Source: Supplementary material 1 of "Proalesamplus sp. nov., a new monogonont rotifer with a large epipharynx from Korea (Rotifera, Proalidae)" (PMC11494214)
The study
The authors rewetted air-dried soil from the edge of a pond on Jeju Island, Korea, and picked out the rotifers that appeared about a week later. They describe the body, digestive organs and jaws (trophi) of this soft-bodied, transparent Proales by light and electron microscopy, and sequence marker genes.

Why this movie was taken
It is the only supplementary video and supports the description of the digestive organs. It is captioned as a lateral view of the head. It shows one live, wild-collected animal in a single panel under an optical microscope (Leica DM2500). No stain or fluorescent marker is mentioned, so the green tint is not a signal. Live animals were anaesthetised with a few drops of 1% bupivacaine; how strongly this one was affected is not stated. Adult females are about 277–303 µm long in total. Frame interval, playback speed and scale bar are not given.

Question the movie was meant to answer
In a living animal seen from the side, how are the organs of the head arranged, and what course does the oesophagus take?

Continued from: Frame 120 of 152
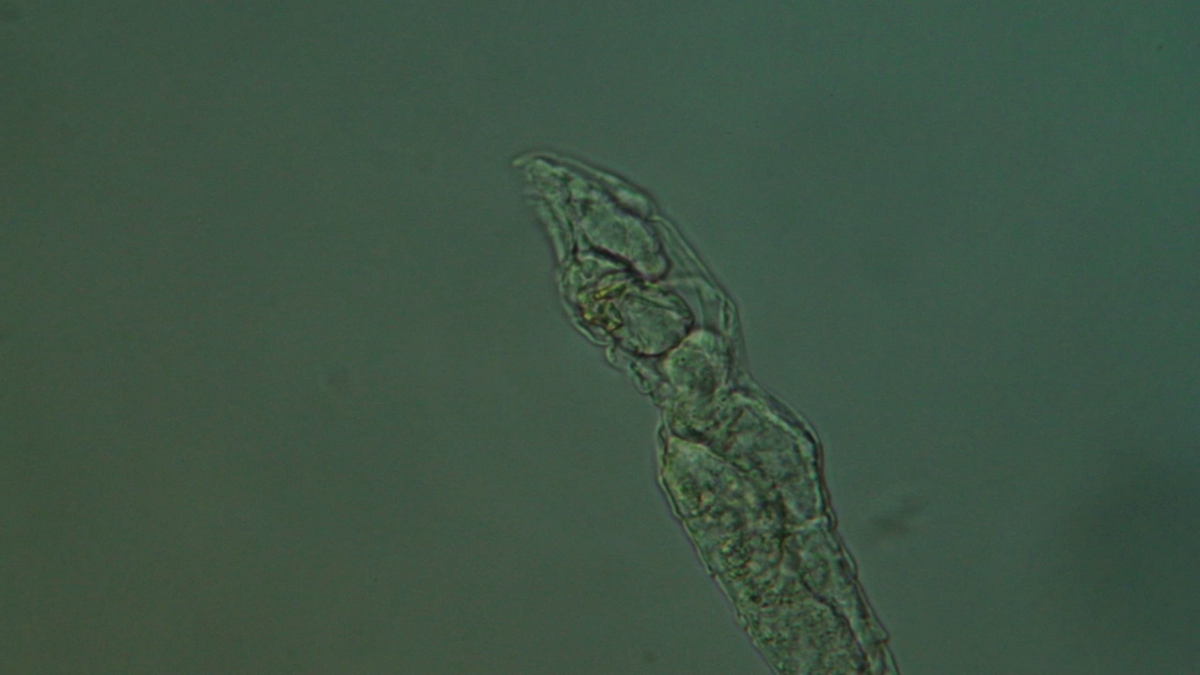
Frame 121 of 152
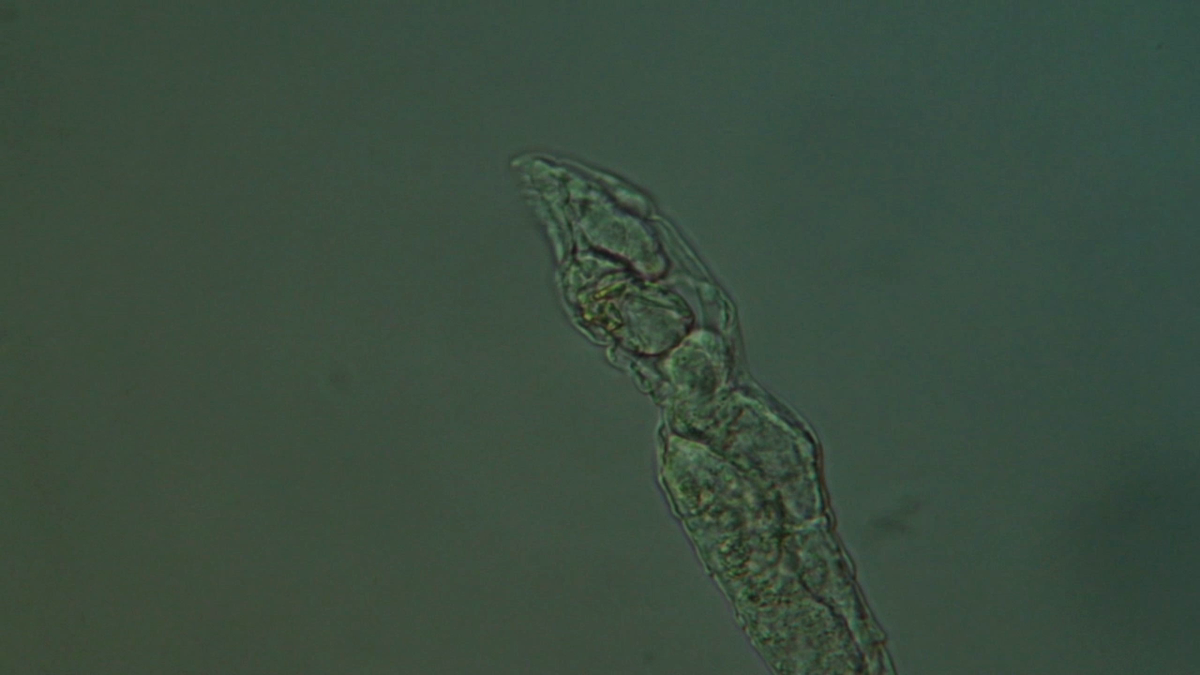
The hind trunk edges very slightly ventrally over this single-frame step while the head stays in place, which reverses the direction of the slow turn. The shift is tiny and without a twitch, so passive drift or a small change in body-wall tone could cause it. Brain, mastax and rounded body keep their outlines, and the waist holds its width. The whole field darkens slightly, water included, so the change in tone is in the illumination or exposure and not in the tissue.

The rods of the probable trophi keep their spacing, which means two successive steps without a jaw stroke; anaesthesia or a pause in chewing would look the same. The rounded body's border is slightly crisper, but it neither swells nor moves, so this is no sign of secretion or of food arriving.

The oesophagus keeps its dorsal route and again changes its outline along it, as does the ciliated fringe of the head, while neighbouring organs do not. Its activity therefore continues from frame to frame, though no discrete food particle passes.

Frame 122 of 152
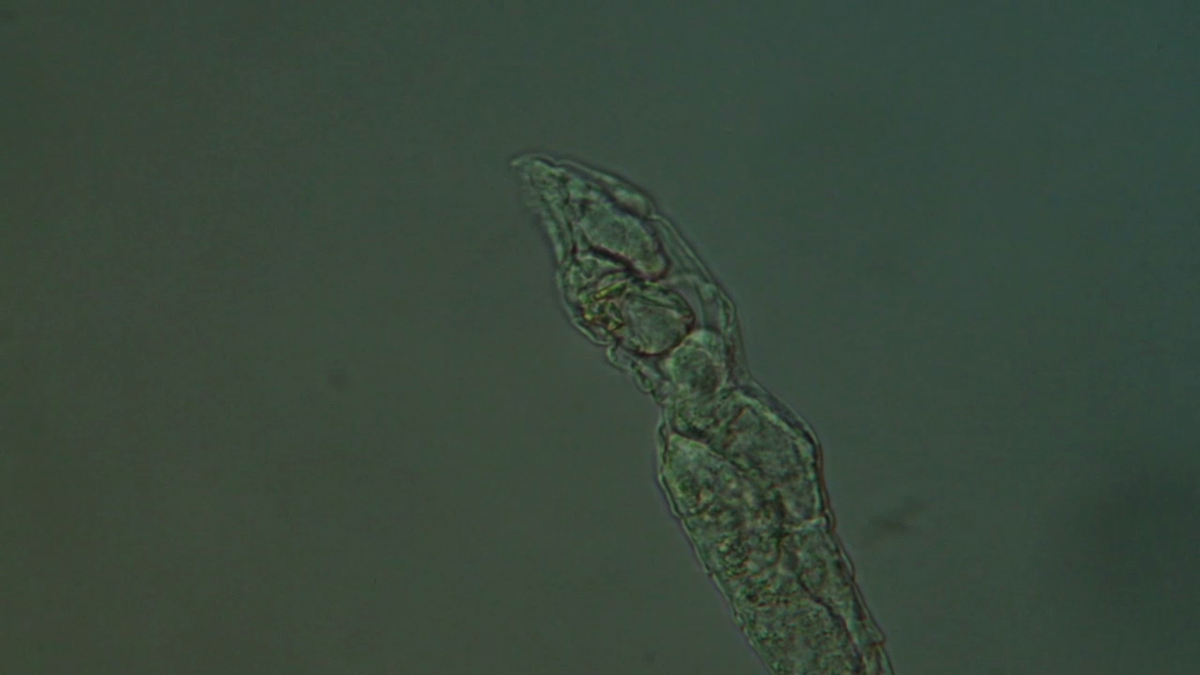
The hind trunk again edges slightly ventrally while the mastax moves a trace dorsally, so the animal is slowly pivoting back. The trunk organs also creep a little toward the head, perhaps a slight shortening. Neither movement is a twitch, and the waist is no tighter. The rods of the probable trophi stay in place, a third successive step without a jaw stroke, which still cannot separate anaesthesia from a pause in chewing.

The contours dorsal to the mastax behave differently from one another, and that helps to sort them. The pale arch from the brain–mastax junction and the thicker, uneven contours against the dorsal integument change shape again in this step, so both belong to the active tube, probably the oesophagus with beating cilia inside. The faint inner line that drops through the clear space toward the front of the rounded body stays still. It is more likely a membrane, a muscle strand or an organ border than the moving part of the oesophagus. No passing food shows the direction of transport.

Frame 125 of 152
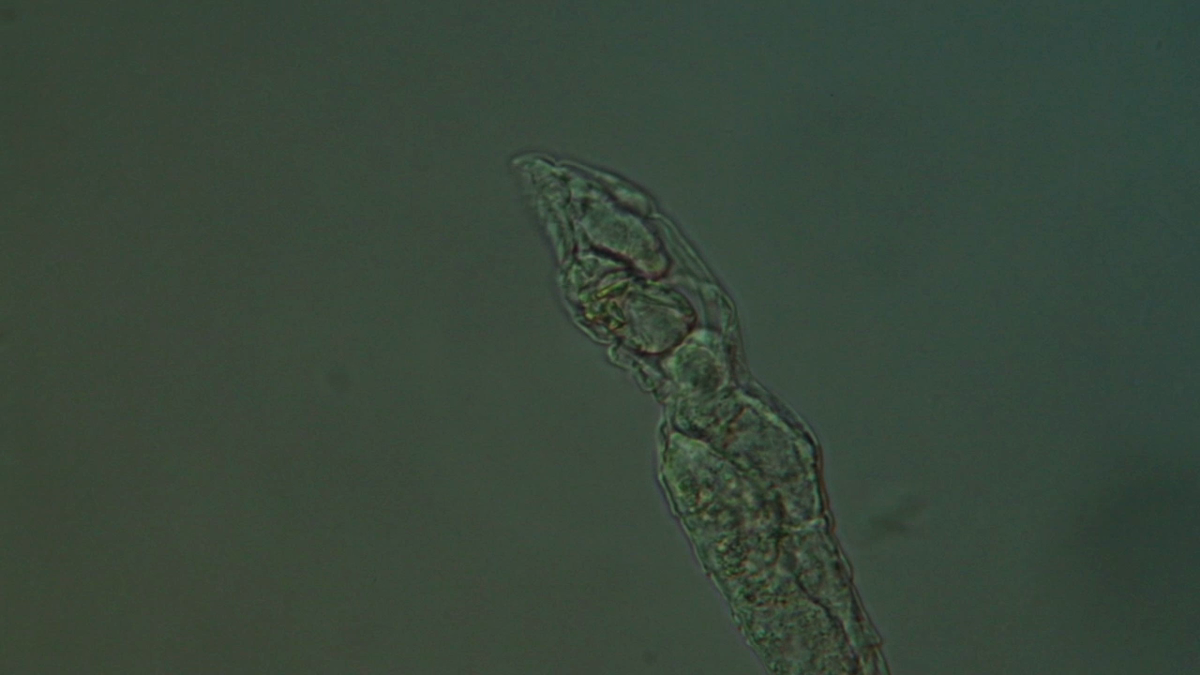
The animal continues its slow pivot over these three frames: brain and mastax shift slightly toward the dorsal side while the hind trunk moves slightly ventrally. Opposite shifts at the two ends make this a real turn, by drift or weak muscle action, and there is no twitch. The waist holds its width. The rods of the probable trophi stay in place, extending the run without a jaw stroke, which still fits either anaesthesia or a pause in chewing.

Dorsal to the mastax, the pale strand leaves the brain–mastax junction and bends at the dorsal integument, and its outline differs again from three frames earlier along both arch and descent. The fainter inner line through the clear space keeps its place, so the two do not behave as a matched pair of walls: the moving strand is the probable oesophagus, the still one a neighbouring structure. The coronal fringe changes too. No food particle can be followed, but the continuing undulation supports the dorsal loop as a working tube.

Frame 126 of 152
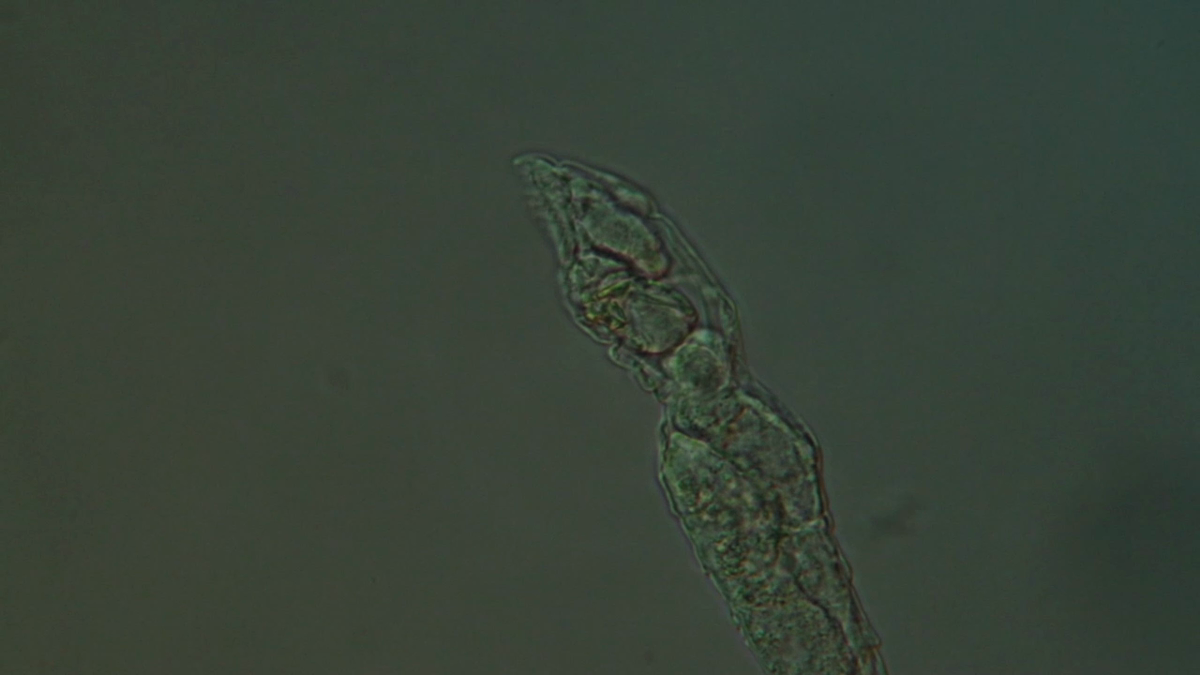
The slow pivot goes on by another small step, head slightly dorsal and hind trunk slightly ventral, with no twitch and no change at the waist. The probable trophi again make no stroke. The image is slightly darker throughout, which is not a change in the tissue.

The movement is small enough to leave the front of the trunk readable: an oblique cleft separates a ventral, coarsely granular lobe from a smoother dorsal one, which ends at a short transverse border near the dorsal wall. In other rotifers the yolk-producing vitellarium usually lies ventral to the gut, so the ventral lobe could include vitellarium and the dorsal one stomach or a gland. In a Korean soil Cephalodella the gastric glands are large, oval and granular and sit at the antero-dorsal part of the stomach (PMC10208814). Without gut contents moving or visible nuclei, assigning the lobes here remains a guess.

The oesophagus changes shape once more on its way around the clear space, and the coronal fringe with it, so ciliary activity continues while the jaws stay still.

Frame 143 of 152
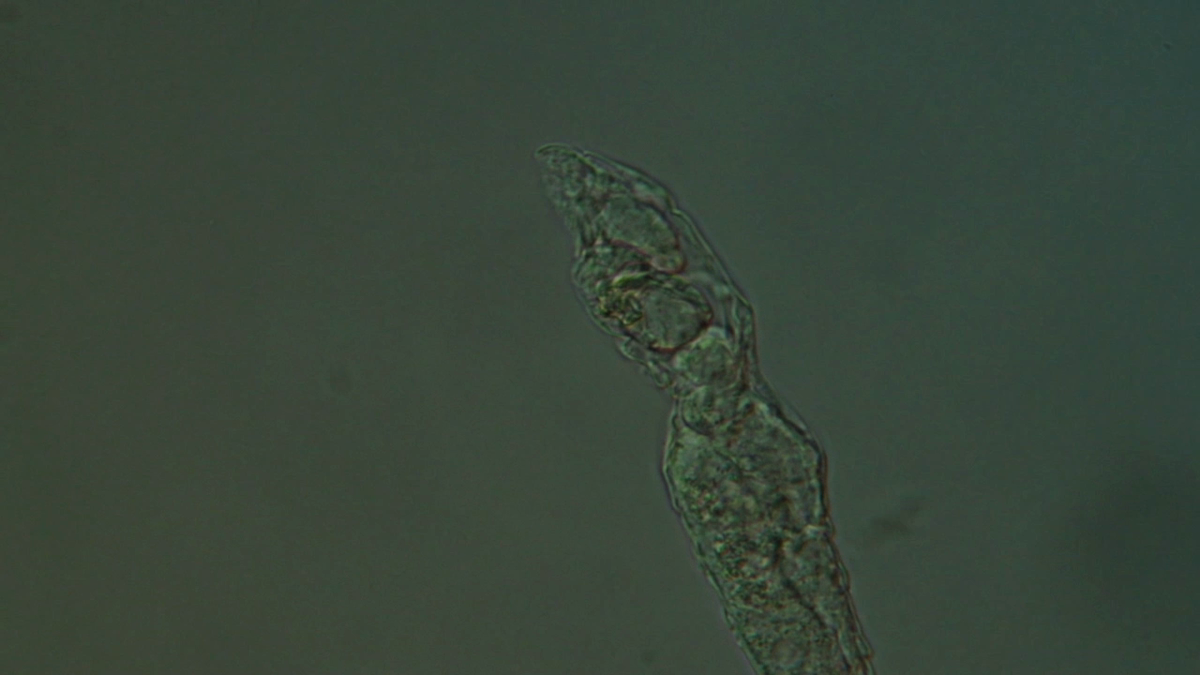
The animal swings back further and more strongly, continuing the slow return turn: the head moves forward and toward the dorsal side, while the hind part of the visible trunk edges ventrally. Head and trunk turn by similar small angles of about two to four degrees and keep their distance, so this is a whole-body pivot and not a stretch at the neck. The movement is gradual, without a twitch, and drift or weak muscle action could drive it.

A second rounded body becomes distinct at the waist, between the first and the trunk mass. Rotifers usually have paired gastric glands, so these could be the two, but the second could equally be the front of the stomach, exposed by the changing focus or a slight roll.

The probable trophi look more compact and darker, but they blur into this focus change, so I would not call it a jaw stroke. The oesophagus keeps undulating throughout, and its bend and its descent past the first rounded body persist through the reversal. That again favours a fixed dorsal loop whose lining or wall is active, with its stomach junction still hidden.

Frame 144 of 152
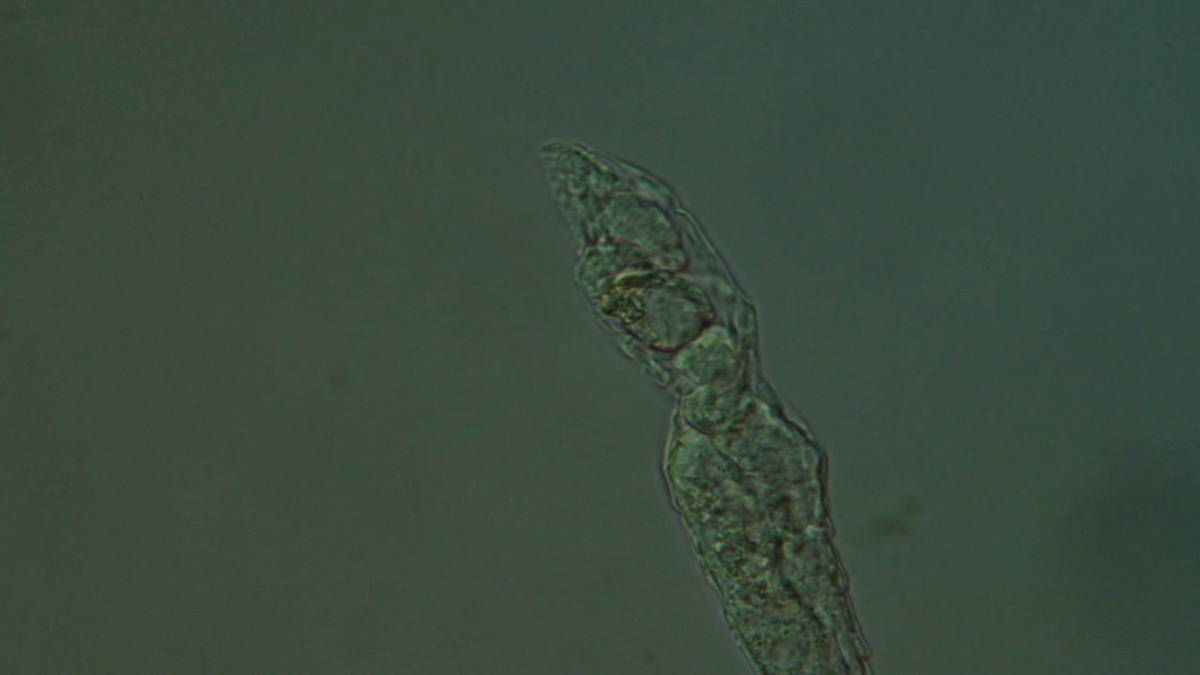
The animal makes a tiny further pivot in the same direction: head tip and mastax shift slightly toward the dorsal side while the trunk's shoulder hardly moves. Head and trunk turn by the same small angle, so the head shifts more simply because it lies farther from the pivot in the trunk. Nothing here requires the neck to bend; passive drift or weak muscle action could turn the animal.

The probable trophi keep their arrangement at the ventral front of the mastax, without a jaw stroke. The second rounded body stays distinct at the waist, its curved rear border meeting the front of the trunk lobes. Its persistence makes it a real organ boundary, but front of the stomach or second gastric gland both remain possible.

The oesophagus keeps its dorsal bend and runs past the first rounded body toward the waist. Its outline changes again between these two frames, more than that of the organs around it, so its cilia or wall are still active. No food particle can be followed, and its stomach junction remains unresolved.

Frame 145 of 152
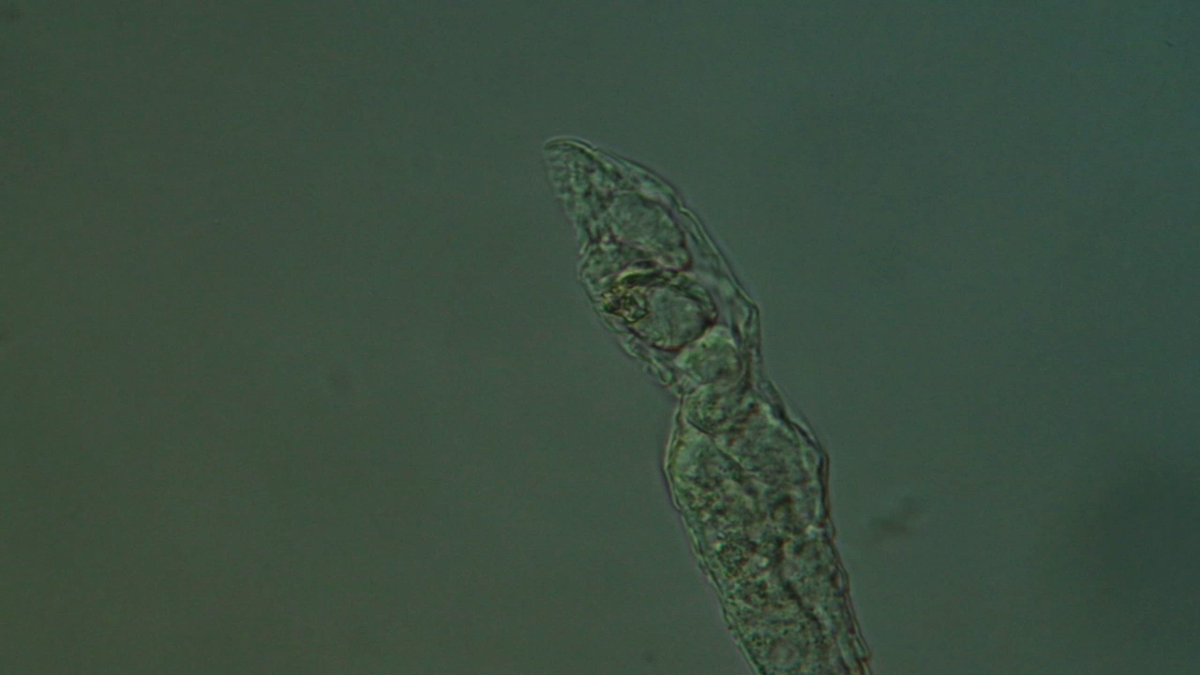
The head keeps swinging slowly toward the dorsal side, part of the same whole-body pivot. The displacement is largest at the head tip, smaller at the mastax and almost nil in the hind trunk, but the trunk turns through at least as large an angle as the head. This places the pivot in the trunk and gives no sign of a hinge at the waist. Drift about an anchored hind end would produce it; body-wall muscles behind the field could too.

Brain, mastax and the first rounded body are carried along without changing shape, and the probable trophi again make no stroke, so this is posture and not chewing. The oesophagus follows the head at its dorsal bend, and its part descending beside the first rounded body undulates clearly in this step. The activity therefore extends well past the bend toward the waist. No food particle can be followed, and its stomach junction remains hidden.

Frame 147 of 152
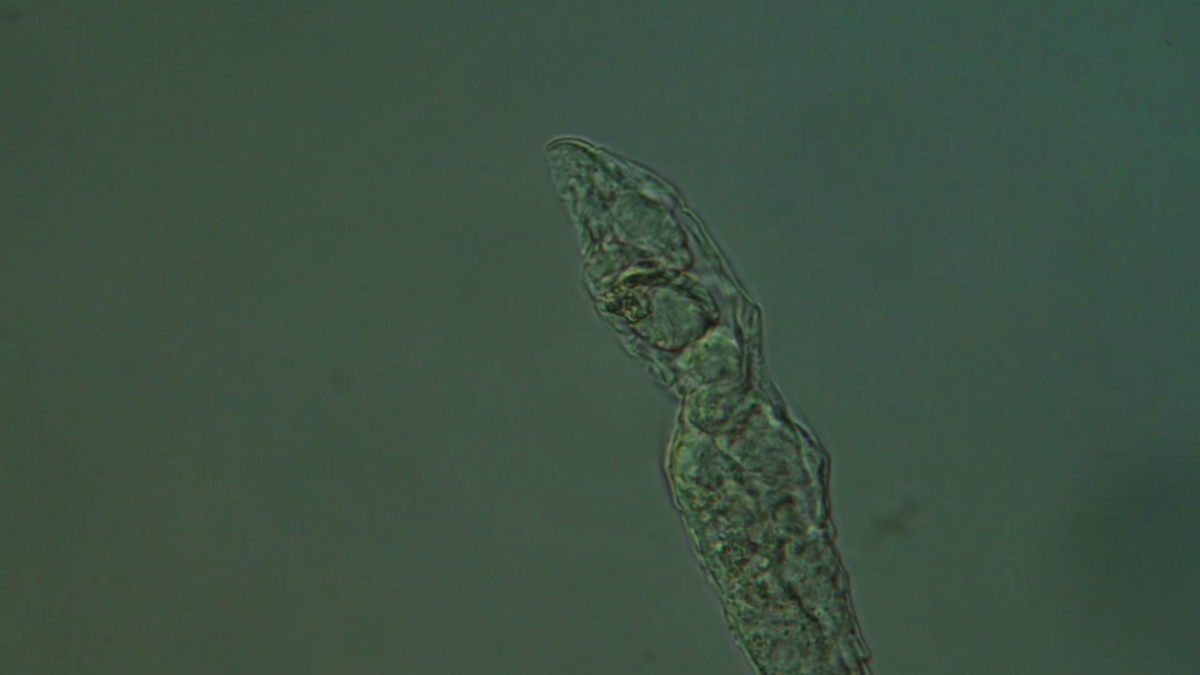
The animal has almost stopped moving: head tip, mastax and the trunk's shoulder shift toward the dorsal side by at most a trace, with head and trunk turning together. This is the tail end of the whole-body pivot, and passive drift would explain it. Body-wall muscle shows no twitch, and the waist keeps its width.

The second rounded body at the waist now has a more complete outline, nested between the first and the trunk lobes, with the oblique cleft still visible behind it. A small shift in focal depth explains the clearer outline without any swelling or contraction. A rounded organ is clearly there, but gastric gland or front of the stomach both remain possible.

The probable trophi again make no stroke. The oesophagus keeps its dorsal bend and its descent beside the first rounded body, and its descending part continues to undulate while that body stays still. Its cilia or wall therefore stay active as the posture settles, though no food particle reveals the stomach junction.

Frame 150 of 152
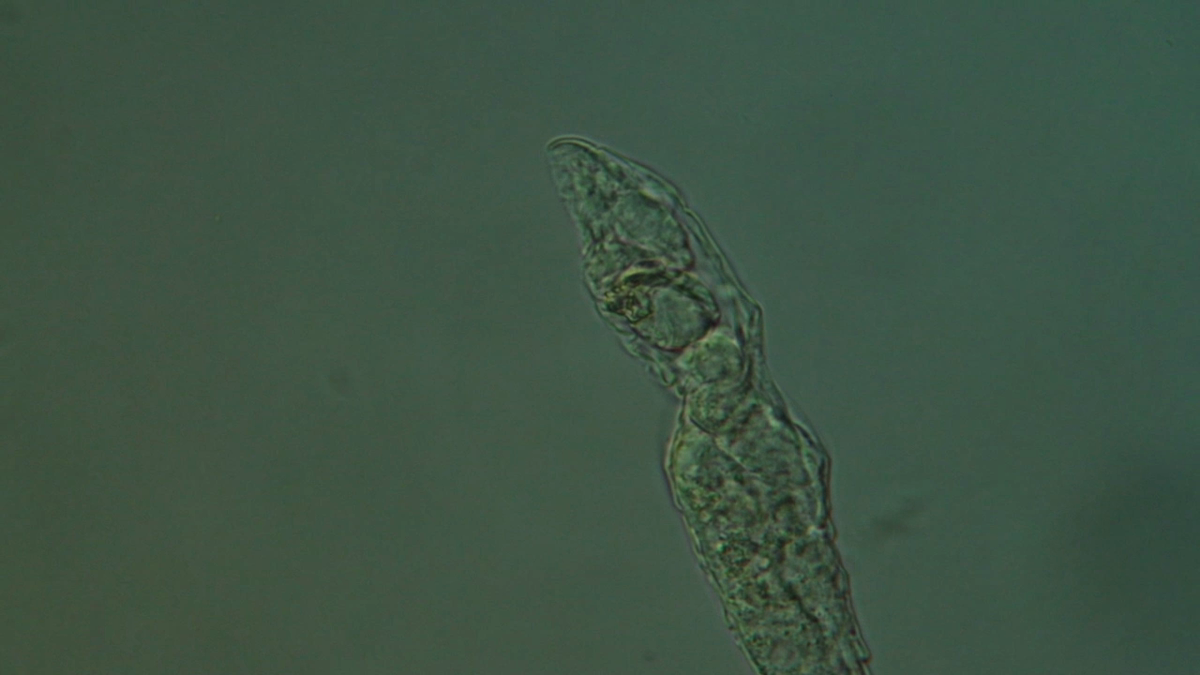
The animal holds its posture over these three frames. Head tip, mastax, both rounded bodies and the trunk's shoulder keep their positions to within a trace and the waist holds its width, so the recent dorsal swing has stopped, with body-wall tone steady or passive drift ended. The probable trophi again make no stroke, which fits anaesthesia or a pause in chewing.

The oesophagus is the exception: it goes on undulating, most clearly where it turns down from the dorsal bend. In this steady pose its lower part is also easier to follow. From the bend, closely paired dark lines descend beside the first rounded body and curve inward behind it, toward the second rounded body and the dorsal trunk lobe. Movement can be seen only part of the way down these lines, beside the first rounded body. That course suits an oesophagus reaching the front of the stomach and slightly favours a stomach reading for the second body or the dorsal lobe, but the lines fade before any junction and no food particle can be followed.

